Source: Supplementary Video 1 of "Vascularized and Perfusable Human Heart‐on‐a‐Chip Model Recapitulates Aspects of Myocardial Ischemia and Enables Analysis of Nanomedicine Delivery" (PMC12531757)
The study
The authors co-culture human iPSC-derived cardiomyocytes, cardiac fibroblasts and endothelial cells in a fibrin gel inside a microfluidic chip, as a model of heart muscle for studying disease and testing drug carriers.

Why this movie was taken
It is part of the basic description of the engineered tissue. No drug treatment is stated for it. Green is a GCaMP calcium indicator in the cardiomyocytes (brighter when calcium rises). Red is RFP in endothelial cells (HUVECs, according to the video legend; the main text describes cardiac microvascular endothelial cells), which form the vessels. No label for fibroblasts is mentioned. Three panels show the same field: green (left), red (middle), merge (right). The printed clock runs from 00:00 to 00:28, probably min:s, but the units are not labelled. Scale bar 50 µm.

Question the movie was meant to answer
What do the cardiomyocyte calcium signal and the endothelial network do over time, and is there any relation between them?

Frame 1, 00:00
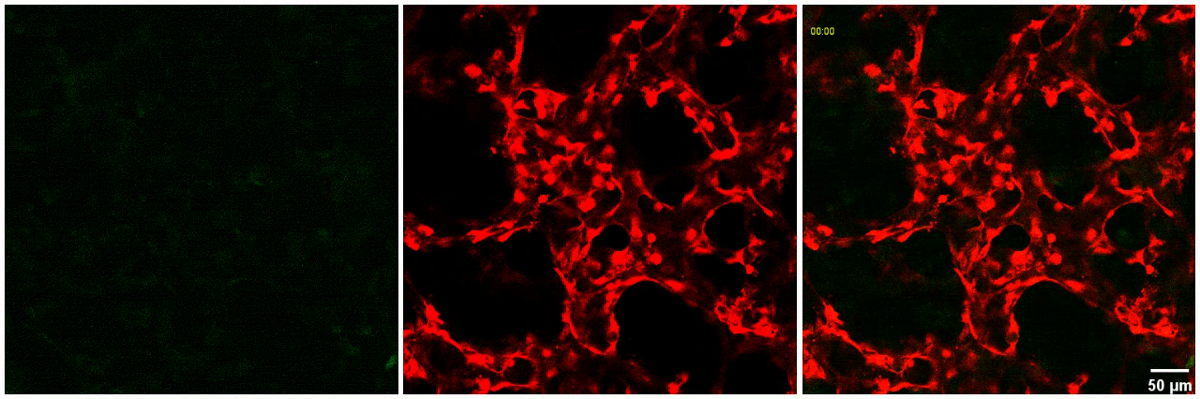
This engineered heart tissue pairs cardiomyocytes with an endothelial network in fibrin, alongside fibroblasts that carry no stated label. In cardiomyocytes generally, each action potential opens L-type calcium channels, the entering calcium releases more from the sarcoplasmic reticulum, and the rise drives contraction. SERCA and the sodium-calcium exchanger then clear the calcium so the cell relaxes, while gap junctions pass excitation between neighbours. GCaMP reports that cycle here, and RFP shows whether the endothelial cells are pulled along by the beat or remodel independently.

At the start the cardiomyocytes are probably in diastole: GCaMP is close to background nearly everywhere, with only faint patches and one brighter spot at the field's edge, perhaps a cell with higher resting calcium or more indicator. One frame cannot separate rest between beats from quiescence or weak expression.

The endothelial cells have already joined into a branching, looping network, with elongated cells lining its cords and rounded cell bodies crowding the broad junctions. The RFP-free spaces they enclose, tens of micrometres to over 100 µm across, are more likely matrix and unlabelled or dim cells than vessel lumens, and some faint GCaMP patches lie there. Whether the cords are hollow or perfused cannot be judged from this plane.

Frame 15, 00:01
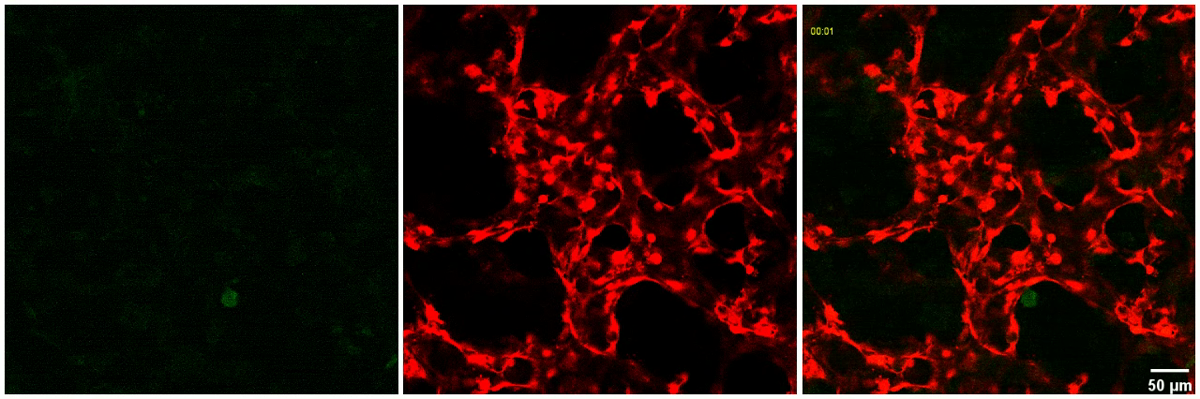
One cardiomyocyte raises its calcium on its own. A compact, rounded cell roughly 20 µm across, tucked beside the endothelial cord in a large RFP-free gap, goes from background to clearly GCaMP-bright within a fraction of a second by the clock, if it counts seconds. The surrounding cords hold still, so a cell drifting into focus is less likely than a real calcium rise, either from a spontaneous action potential or from local release by the sarcoplasmic reticulum. No comparable rise appears elsewhere, so this is not a synchronous beat of the field. The cell is probably poorly coupled to its neighbours, or they are dim or out of plane.

The cell at the field's edge has meanwhile dimmed, which favours the decline of an earlier transient over the steadily high calcium or strong expression I suggested before.

The endothelial cells show no visible displacement or remodelling, so this single-cell event does not measurably pull on the network.

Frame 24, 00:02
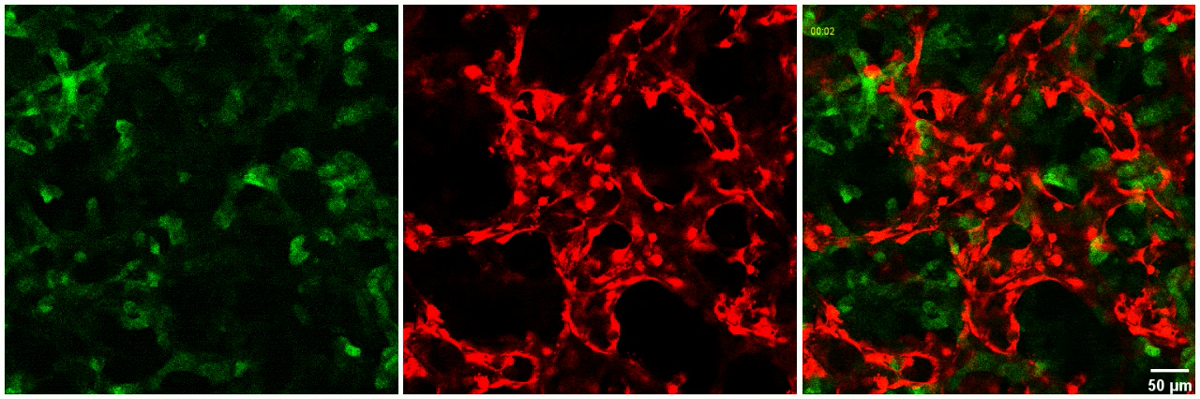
The cardiomyocytes now fire as a connected tissue: a calcium rise takes in dozens of cells within about a second, if the clock counts seconds, so the earlier darkness was diastole between beats. Gap-junction spread of action potentials, followed by sarcoplasmic reticulum release, probably links them.

Cells in one half of the field brighten first. The other half then follows, including a strongly bright, branched cluster, while many early cells are already fading as calcium is cleared. This could be a travelling wave, but line-by-line scanning of a near-simultaneous beat would give the same split, so direction and speed are unproven.

The rounded cell that fired alone does not light with the tissue. It is still fading from its own transient, so it may be refractory or uncoupled.

Many active cardiomyocytes fill RFP-free spaces between endothelial cords, confirming that these are not simply lumens, although some gaps remain dark. The endothelial cords keep their connections but move with the beat, typically by almost 2 µm and in places by 3 to 4 µm, against about 0.1 µm before it. Cords with little GCaMP signal beside them move as far as the rest, so the contracting muscle is probably pulling the whole network.

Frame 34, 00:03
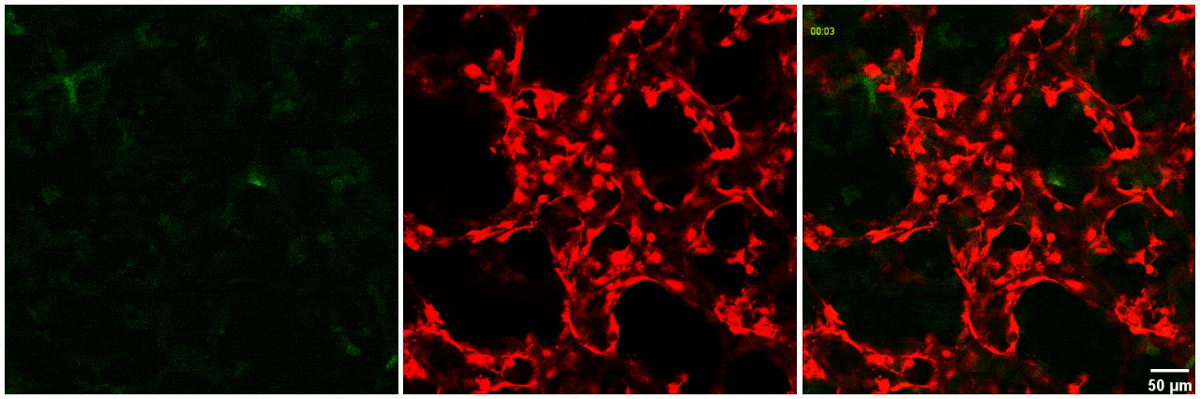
The cardiomyocytes are clearing calcium and returning to diastole. GCaMP falls across the field within about a second, if the clock counts seconds, leaving most cells near background. SERCA pumping calcium back into the sarcoplasmic reticulum, with sodium-calcium exchange, probably drives the fall, although GCaMP's slow calcium release can stretch it. The half that lit first is also dimmer first, as expected if one common beat is read line by line.

The branched cluster and a small cell beside an endothelial cord stay visible longest. The cluster as a whole loses the same fraction of its signal as neighbours on the same scan lines, so its visibility mostly reflects a brighter start. The small cell keeps about a quarter of its peak when its neighbours keep about a seventh, so slower clearance is likelier there.

The endothelial network keeps its branches, and its cords slide back towards their resting places: displacement falls from almost 2 µm to about 0.3 µm as calcium falls. Several small loops that had narrowed during the beat reopen. The cords are therefore probably tugged by the beat and recoil as the muscle relaxes. A shift through the focal plane could contribute, and one beat cannot establish the coupling.

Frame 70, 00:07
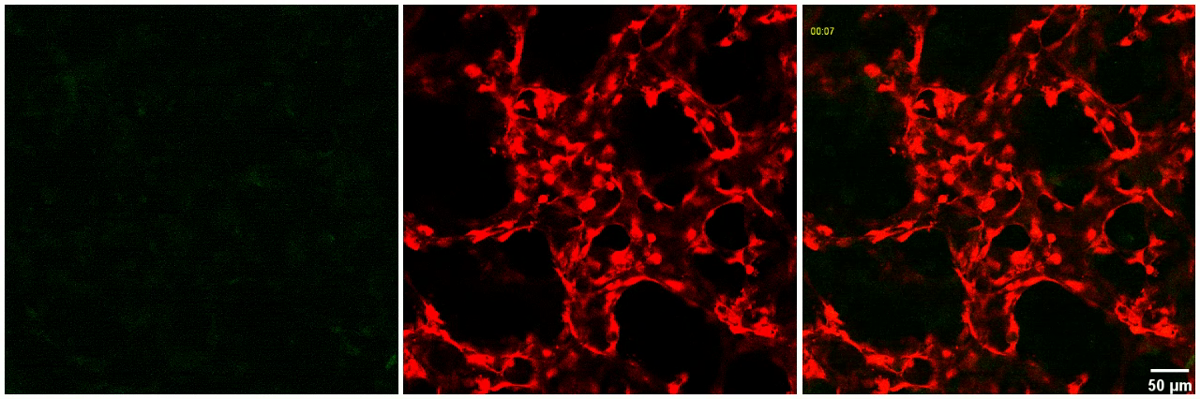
The cardiomyocytes finish clearing calcium and stay in a long diastole. The last visible cells, the branched cluster and the small cell beside the cord, fade quickly at first and then slowly until they are almost lost in background. That tail weakens the idea that their resting calcium is high. Slower clearance, or a brighter starting signal from more indicator, still fits. One cell at the field's edge keeps a faint signal.

No new tissue-wide rise appears, and the rounded cell that fired alone stays quiet. If the clock counts seconds, the pause already exceeds three seconds, slower than many iPSC-cardiomyocyte cultures beat. Slow automaticity, perhaps from few active pacemaker cells or a cool stage, could explain this, but one interval cannot set a rate.

The endothelial cords hold nearly still and do not remodel while calcium is low. This quiet baseline fits the earlier loop changes being beat-driven recoil, though another beat is needed to test it.

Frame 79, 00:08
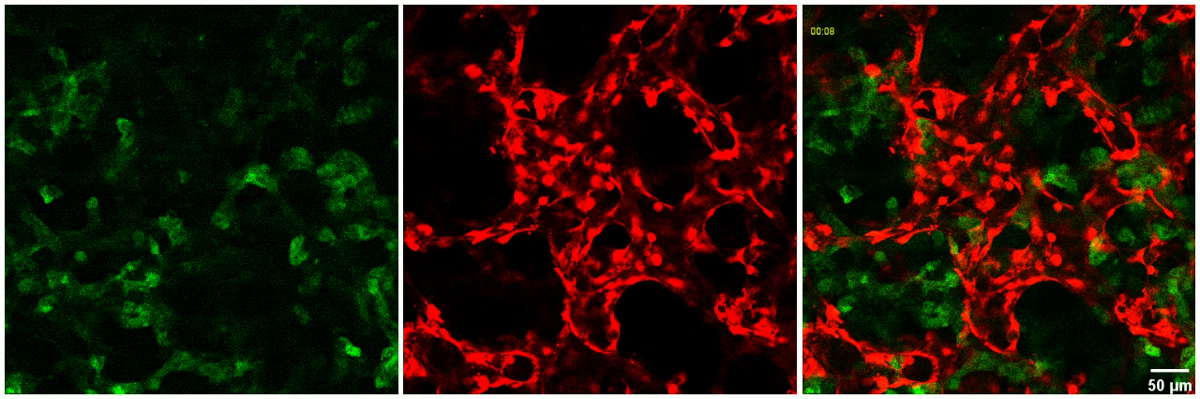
The cardiomyocytes fire a second tissue-wide beat, so the long quiet was diastole in a slow rhythm. Cells go from background to GCaMP-bright in one image update, about half a second if the clock counts seconds, as expected when action potentials trigger sarcoplasmic reticulum release. The gap since the last beat is just under six seconds, or about 10 beats per minute, though one interval cannot show regularity.

Both halves of the field are lit together this time, apart from dimmer cells along the edge opposite the half that lit first in beat one. This weakens my slow travelling-wave idea and favours a scanning effect for the earlier split. In iPSC-cardiomyocyte monolayers excitation travels at about 9 to 11 cm/s (PMC7844414), so it would cross half a millimetre in about 5 milliseconds, too fast to resolve here.

The small cell beside the cord is again among the brightest, while the branched cluster is still rising.

The endothelial cords move in the same update, by about 1 µm typically and over 3 µm in places. The displacement is smallest where the cardiomyocytes are still early in their rise and grows across the field to where calcium has been up longest. That order fits calcium rising before force, and force then pulling on the cords.

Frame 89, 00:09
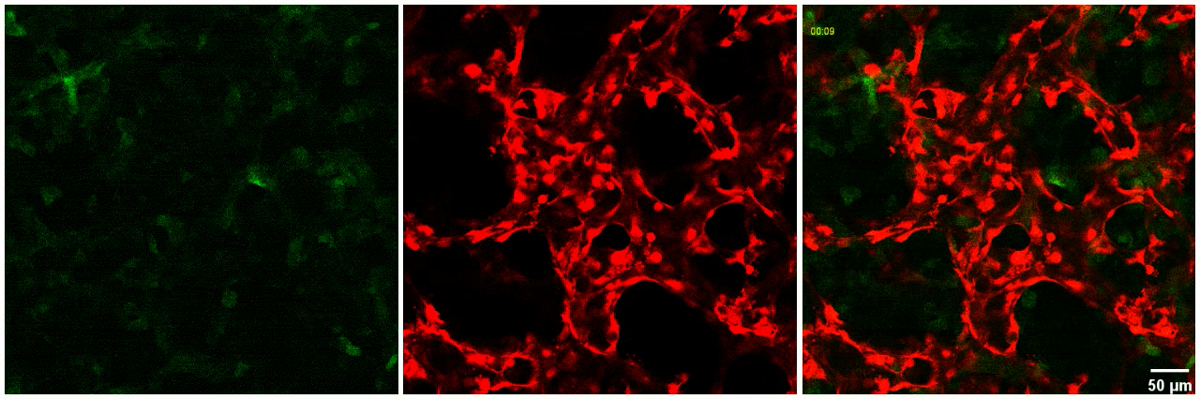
The cardiomyocytes clear the second beat's calcium, and most have lost more than half of their signal within about a second, with more still to go. Cells in the half that lit first in beat one are again the first to fade, as line-by-line reading of a common beat would show. The core of the branched cluster brightens late even compared with its own arms and looks more compact, so delayed release there is possible, though contraction may instead be gathering its cells or moving them into the focal plane.

The rounded cell that fired alone now lights too, reaching full brightness while the others are fading. It was still dark about 0.3 seconds after the tissue's upstroke, too late for direct conduction through well-coupled neighbours. The cluster and the small cell beside the cord again stay visible longest.

The endothelial network keeps its connections while its cords reach their largest displacement, typically about 1.6 µm, just after the calcium peak, then move most of the way back. Most small loops that change shape narrow at the peak and reopen as calcium falls, while a few do the reverse. This order, now seen after a quiet baseline, suggests that contraction distorts the loops and relaxation lets them recoil. Vertical tissue motion could contribute.

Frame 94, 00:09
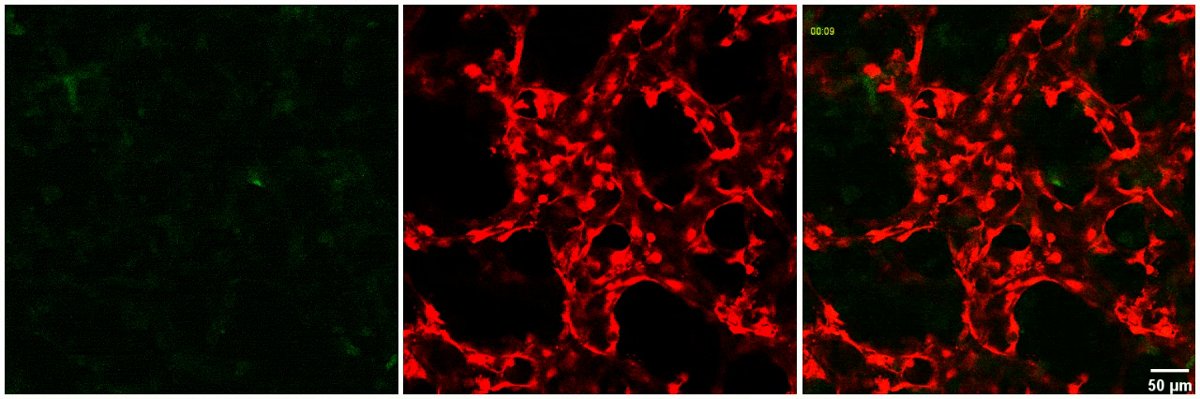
The cardiomyocytes complete most of their calcium clearance and re-enter diastole, so the second beat ends much as the first did. GCaMP sinks towards background in nearly all cells together, with no visible front, consistent with SERCA and sodium-calcium exchange acting in parallel across the tissue. The branched cluster loses most of its signal but stays faintly visible, and the small cell beside the cord keeps a bright edge. The cluster has lost the same share of its peak as neighbours on the same scan lines, so more signal to begin with explains most of its persistence. The small cell keeps about a fifth of its peak when its neighbours keep a tenth, which points to slower clearance there, as in the first beat.

The fall arrives as one step after several unchanged frames, so each cell is sampled only about every half second if the clock counts seconds, too coarsely for a decay constant of a single cell.

Endothelial cords keep their connections and creep further back towards rest, from about 0.4 to 0.2 µm of displacement, in the same step. That timing fits passive movement as the muscle relaxes, but vertical motion could contribute.

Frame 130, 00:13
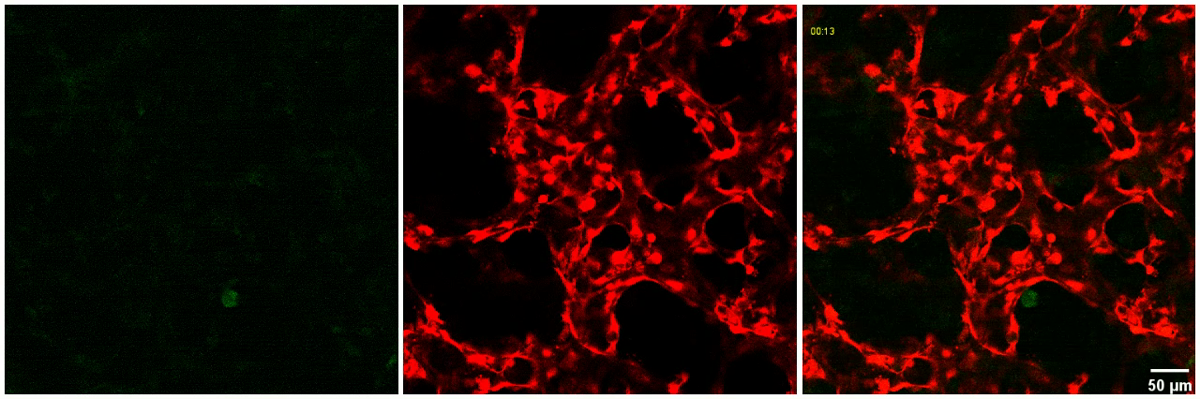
One cardiomyocyte again raises its calcium while the rest of the tissue is in diastole. Its size (about 20 µm), rounded shape and place beside the endothelial cord in a large RFP-free gap match the cell that fired alone earlier. It stays at background for about three seconds, if the clock counts seconds, then appears in one step with still cords around it, so a real calcium rise is likelier than a focus shift. A repeat solo event strengthens the case that this cell is weakly coupled and has its own automaticity or spontaneous sarcoplasmic reticulum release.

Its first event came less than a second before a tissue beat, but no solo rise was seen before the second beat, when it lit late instead, so a pacemaker role is doubtful.

Elsewhere, cardiomyocytes finish clearing calcium: the branched cluster and the small cell beside the cord fade slowly into background, repeating the first beat's tail. The endothelial network stays nearly still, again linking its movements to beats rather than remodelling.

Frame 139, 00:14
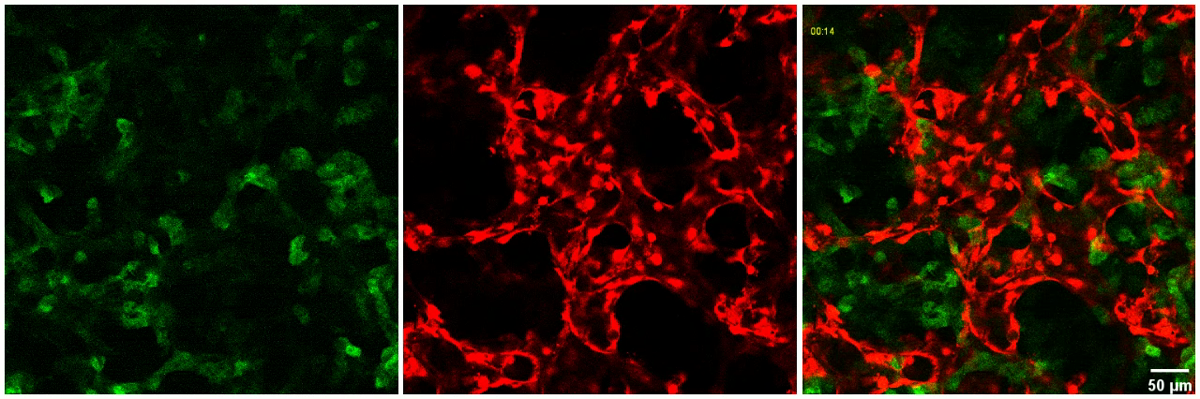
The cardiomyocytes fire a third tissue-wide beat, about six seconds after the second if the clock counts seconds. With a similar gap before the second beat, this suggests a slow, fairly regular rhythm of around 10 per minute. GCaMP rises from diastolic background across the field in one image update, fitting rapid electrical spread followed by sarcoplasmic reticulum release, but too fast here to reveal an origin.

The rounded solo cell fades just before the beat and stays near background while the others light up, as it did around the first beat. It may be refractory after its own transient, or simply uncoupled. Its solo rises have now preceded two of three beats, so I should soften my doubt about a pacemaker role, although chance timing or a shared trigger remains possible.

The endothelial cords are pulled in the same update, by about 1.2 µm typically and more than 3 µm in places. As in the second beat, they move least where calcium has only just begun to rise and most where it has been high longest, which fits force developing shortly after calcium.

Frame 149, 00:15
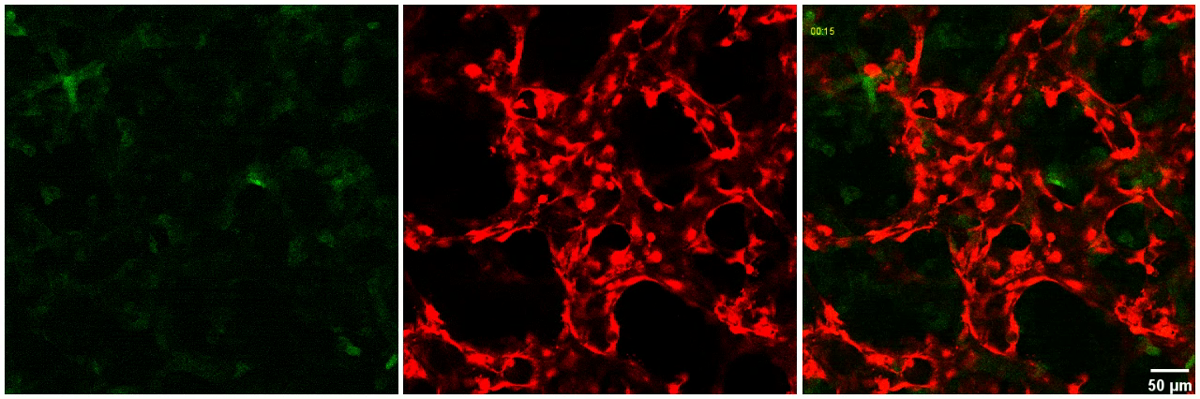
The cardiomyocytes clear the third beat's calcium in two visible steps and keep roughly a third of their signal after about a second, if the clock counts seconds. Clearance looks uneven at first: a ring-like group of cells loses much of its GCaMP signal while cells on the other side of the field stay bright. Since the scan reads the ring later in each image, one common decline explains most of this difference. The core of the branched cluster still brightens late compared with its own arms, as in the second beat. Delayed release could explain that, but contraction gathering its cells or lifting them into focus could too.

The cluster and the small cell beside the cord again fade last. Set against its own peak, the cluster as a whole declines like its neighbours, whereas the small cell is slower. Three repeats make this a stable property of those cells.

The endothelial network keeps its connections while its cords reach their largest displacement, about 1.5 µm, just after the calcium peak and then return most of the way. Most of the small loops that change shape narrow and then reopen. This again fits passive tugging by contracting muscle, with some movement through the focal plane possible. Nothing here suggests that the endothelial cells are remodelling.

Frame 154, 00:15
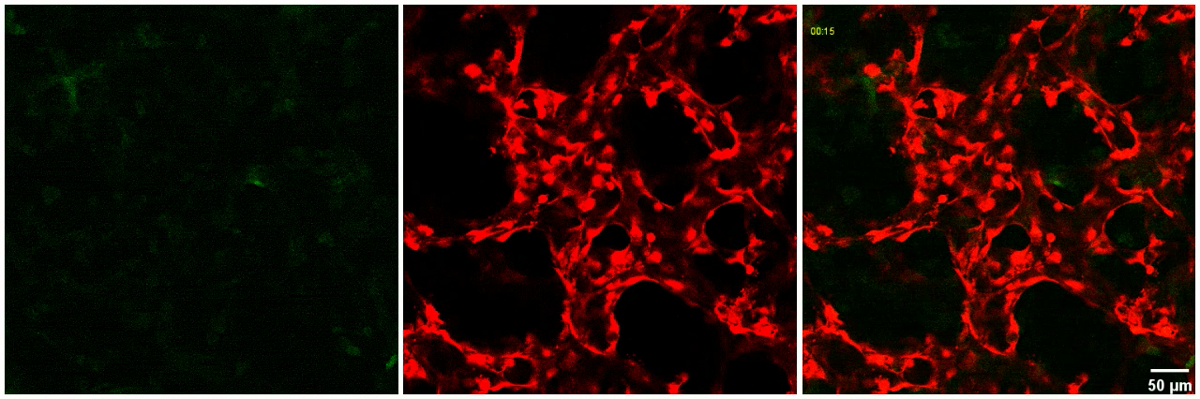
The cardiomyocytes clear most of the third beat's remaining calcium and settle into diastole. GCaMP drops in nearly all visible cells in one image update, about half a second if the clock counts seconds, again without a front. That fits each cell lowering its own calcium, probably through SERCA and sodium-calcium exchange.

The branched cluster dims strongly while its arms keep the same shape and place, so falling calcium explains this phase better than cells leaving the focal plane. The small cell beside the cord loses most of its diffuse signal but keeps a faint bright edge. Both outlast their neighbours again. The cluster simply starts brighter, while the small cell keeps about twice its neighbours' fraction of peak, so slow clearance is likelier there.

The endothelial cords complete most of their remaining return, from about 0.4 to 0.2 µm of displacement. The larger recoil came in the previous update, so this interval adds only a small tail to the evidence for mechanical coupling.

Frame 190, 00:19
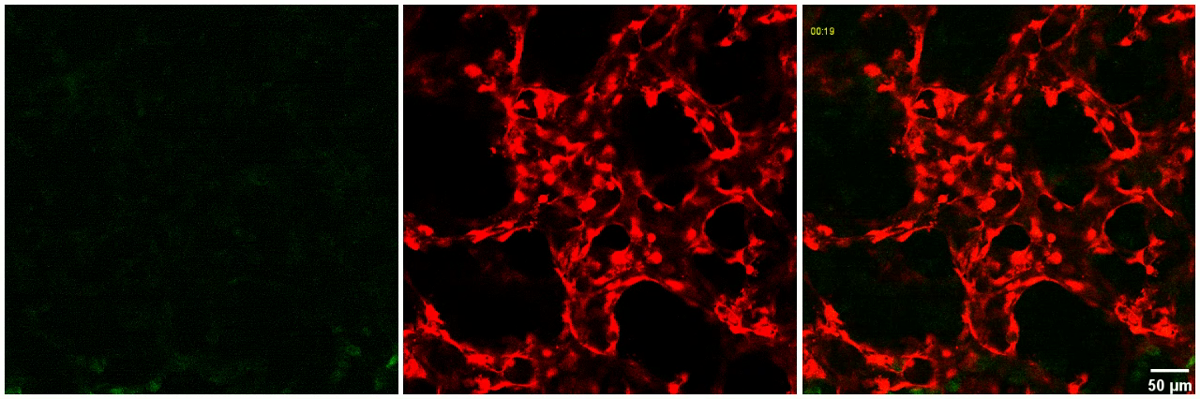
The cardiomyocytes spend about three seconds in diastole, if the clock counts seconds, and then a fourth beat probably begins. The branched cluster and the small cell beside the cord fade slowly to near background, the same long tail as after the first two beats. Several cells along one edge of the field then turn GCaMP-bright in a single image update, while the rest stay dark.

The lit cells form a band along that edge, as expected if the tissue fired when the line scan had almost finished. This fits the scanning explanation for the first beat's split. A local calcium rise, or a wave entering from that edge, remains possible until the next update. As a beat, it would come about five and a half seconds after the third, keeping the slow rhythm.

The rounded solo cell shows no rise beforehand, so if this is a beat, its pacemaker role is again doubtful. The endothelial network holds nearly still throughout diastole and does not yet move as the first cells light, consistent with its shifts depending on contraction that follows calcium.

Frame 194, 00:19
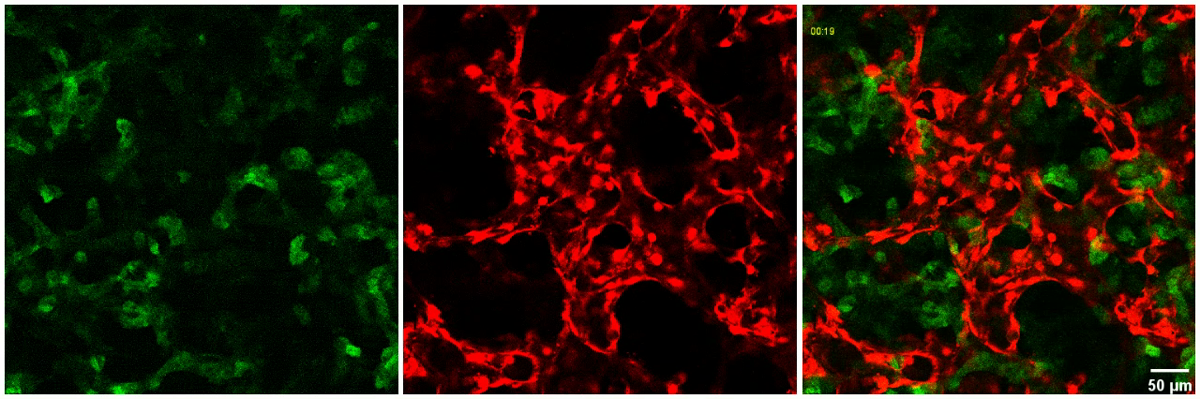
The cardiomyocytes do fire a fourth tissue-wide beat. The cells along the edge that lit first are now joined by cells across the whole field, all rising from diastolic background in one image update. This rules out a calcium rise confined to that edge and favours a scan that caught the beat near its end. The brightness carries on from one image to the next as a single smooth rise in scan order, so a slow wave from that edge is unlikely. The beat comes about five and a half seconds after the third, if the clock counts seconds, so the slow rhythm holds.

Many lit cells have dim centres, probably because GCaMP is largely kept out of the nucleus. The large RFP-free gap that holds the solo cell stays mostly dark, so it probably holds matrix or unlabelled cells.

The endothelial cords keep their connections but are displaced in this update by about 1.3 µm typically and up to 3.5 µm, and several small loops and strands change outline. Following a still diastole, this again fits passive pulling by contracting muscle, although vertical motion could contribute.

